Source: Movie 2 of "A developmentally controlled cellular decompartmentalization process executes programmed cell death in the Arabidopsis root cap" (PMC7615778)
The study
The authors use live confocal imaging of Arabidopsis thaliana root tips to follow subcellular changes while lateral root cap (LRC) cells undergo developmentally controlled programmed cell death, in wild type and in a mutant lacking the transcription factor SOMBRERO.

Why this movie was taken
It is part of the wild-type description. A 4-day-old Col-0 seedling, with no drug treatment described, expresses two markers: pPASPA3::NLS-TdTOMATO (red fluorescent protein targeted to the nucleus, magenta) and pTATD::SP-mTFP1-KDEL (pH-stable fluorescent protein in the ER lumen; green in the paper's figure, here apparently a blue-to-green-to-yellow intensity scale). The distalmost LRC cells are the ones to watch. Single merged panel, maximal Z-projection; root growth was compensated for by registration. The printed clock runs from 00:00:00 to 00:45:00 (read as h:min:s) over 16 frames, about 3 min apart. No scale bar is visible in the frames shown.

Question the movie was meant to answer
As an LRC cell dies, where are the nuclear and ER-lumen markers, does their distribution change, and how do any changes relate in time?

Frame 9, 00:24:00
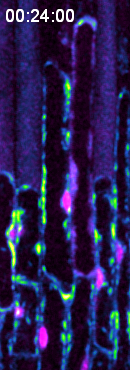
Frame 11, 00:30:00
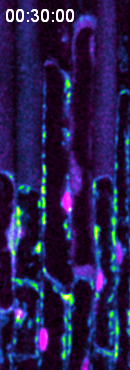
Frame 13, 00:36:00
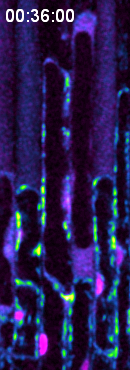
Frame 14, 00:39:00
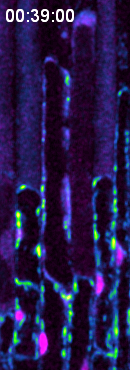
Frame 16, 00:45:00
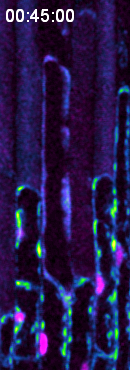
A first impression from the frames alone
The shared end wall appears to reverse its bow before the vacuole collapses, suggesting early turgor loss. Seen: until 00:24 the cytoplasm lining this end wall forms a shallow U or V that bulges into the living rootward cell. At 00:27 it is nearly flat, and from 00:30 the boundary arches the other way, with the living cell doming into the dying one. The dome persists through 00:39-00:42. Established: a thin wall between two turgid cells bows toward the side with lower pressure. Inference: the dying cell's pressure probably fell below its neighbour's between about 00:24 and 00:30, some 6-12 min before the marker-excluding vacuole was lost (00:36-00:39). Tonoplast rupture may therefore follow the mechanical failure rather than cause it, for example if the plasma membrane first leaks ions while still holding proteins. The notes use marker exclusion only and do not mention this mechanical readout. No wall marker is present, so pooling cytoplasm could mimic part of the change.

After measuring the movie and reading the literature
Cell end wall only seems to flip
In one dying root cap cell, cell fluid pools against the lower end wall before the vacuole bursts and makes the boundary look as if it flips its curve, but a real flip of the wall could not be shown.

A marker for the wall is what this claim needs, and Movie 2 has none. A wall flip can therefore be neither shown nor fully excluded here. The claim rests on one cell.

The first reader saw the boundary under a dying root cap cell change from a U bulging into the living cell below to a dome rising from it, before the vacuole was lost, and read this as early pressure loss.

The changed outline is real, but the U and the dome are not the same surface. The U is where the dying cell's cytoplasm, thick at the corners, meets its own vacuole. The dome is where the living cell's cytoplasm meets its vacuole, and it is visible from frame 1. Between frames 9 and 13 released marker fills the dying cell's lower end and the vacuole's limit retreats by 24 pixels. The U is hidden and the dome remains.

The closest stand-in for the wall is the lower edge of the magenta signal. It moves in the claimed direction, from +0.3 to +0.7 pixels in frames 7-9 to between -0.7 and -1.3 in frames 11-13, and its centre rises by about one pixel. A simulated wall that never moves gives 0.6-0.9 pixels with the thicker menisci tried and less with a thin one, so roughly half the shift is unexplained. In frame 14, after collapse, when pressure should be lowest, the proxy reads +0.8±0.5. That is hard to square with a pressure-driven flip, although frame 15 is too noisy to help.

No other readable cell shows the event before collapse: 0 of 2 movies and 0 of 1 figure cell. In Movie 1 the stained wall, if anything, bows the other way after nuclear release. In Figure 2B the stained end membrane keeps its shape. Both are judgements by eye. In Movie 4 only one frame falls between nuclear release and collapse, and values before and after collapse overlap, so that test is weak.

The source paper, where read, does not mention wall bowing or turgor. It does report PI entry around collapse. Figures 3-8 and the supplementary images were not viewed. General ideas of ion and water loss in plant cell death exist elsewhere.

I conclude, at about 75%, that pooling cytoplasm produced the apparent reversal and that early turgor loss is not supported. What remains is modest: in this one cell cytosol collects at the ends for about ten minutes before the vacuole breaks. The cause of the pooling is untested.

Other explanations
Early turgor loss with true wall reversal, about 12%. For: sign and timing of the magenta-edge change in frames 10-13 and the part of it the model leaves over; a thin wall bows toward lower pressure (established knowledge). Against: amplitude near resolution, not kept in frame 14, 0 of 2 movies and 0 of 1 figure cell repeat it. The Movie 4 test is weak: one frame lies between nuclear release and collapse (+1.06±0.19 px), earlier frames span +0.5 to +1.4, and post-collapse frames are +0.56, +0.08, +0.59, -0.39, so two of four overlap the earlier range. My measurement therefore has no clean positive control for a real wall flip in a movie; it recovers wall bow only in simulation.

Projection, focus or registration change, about 8%. For: maximal projection mixes both cells' cytoplasm and the cell tip drifts upward. Against: the pool advances over four frames with a sharp edge and both ends fill.

Movement of the living neighbour's ER or nucleus, about 5% as sole cause; ER bodies do move at the corners.

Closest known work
Nearest opened: PMC7615778 (source): same cells; order of mitochondrial, nuclear/ER, PI entry and vacuole events. Same: partial membrane leak around or before collapse. Different: no mechanical readout found.
PMC10980337 (commentary, opened by search words): same order; no wall bowing or turgor in the passages read.
PMC7604285 (opinion, opened by search words): ion efflux and water loss as a proposed hallmark of plant cell death; no root cap wall data seen.
Not opened, search results only: PMC3466136 (lace plant death sequence), PMC4844282 (plasmolysis review).
Left as new: nothing established; only the end pooling of cytosol in one cell, not found in the passages read.

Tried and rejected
Threshold outline of the whole band: mixes the two cells. Green-only centroid of the wall: +1.7 to -5.2 px with moving ER bodies; it shows no consistent reversal and was not used. Neighbours' lateral ER position: right neighbour 94.9-96.5 px in frames 5-16, no step at frames 9-11, so no sideways pressure signal. Red sum in the cell lane includes neighbouring nuclei and background, so marker conservation was not tested. Movie 3, Movie 5 and Movie 10 could not test the wall.

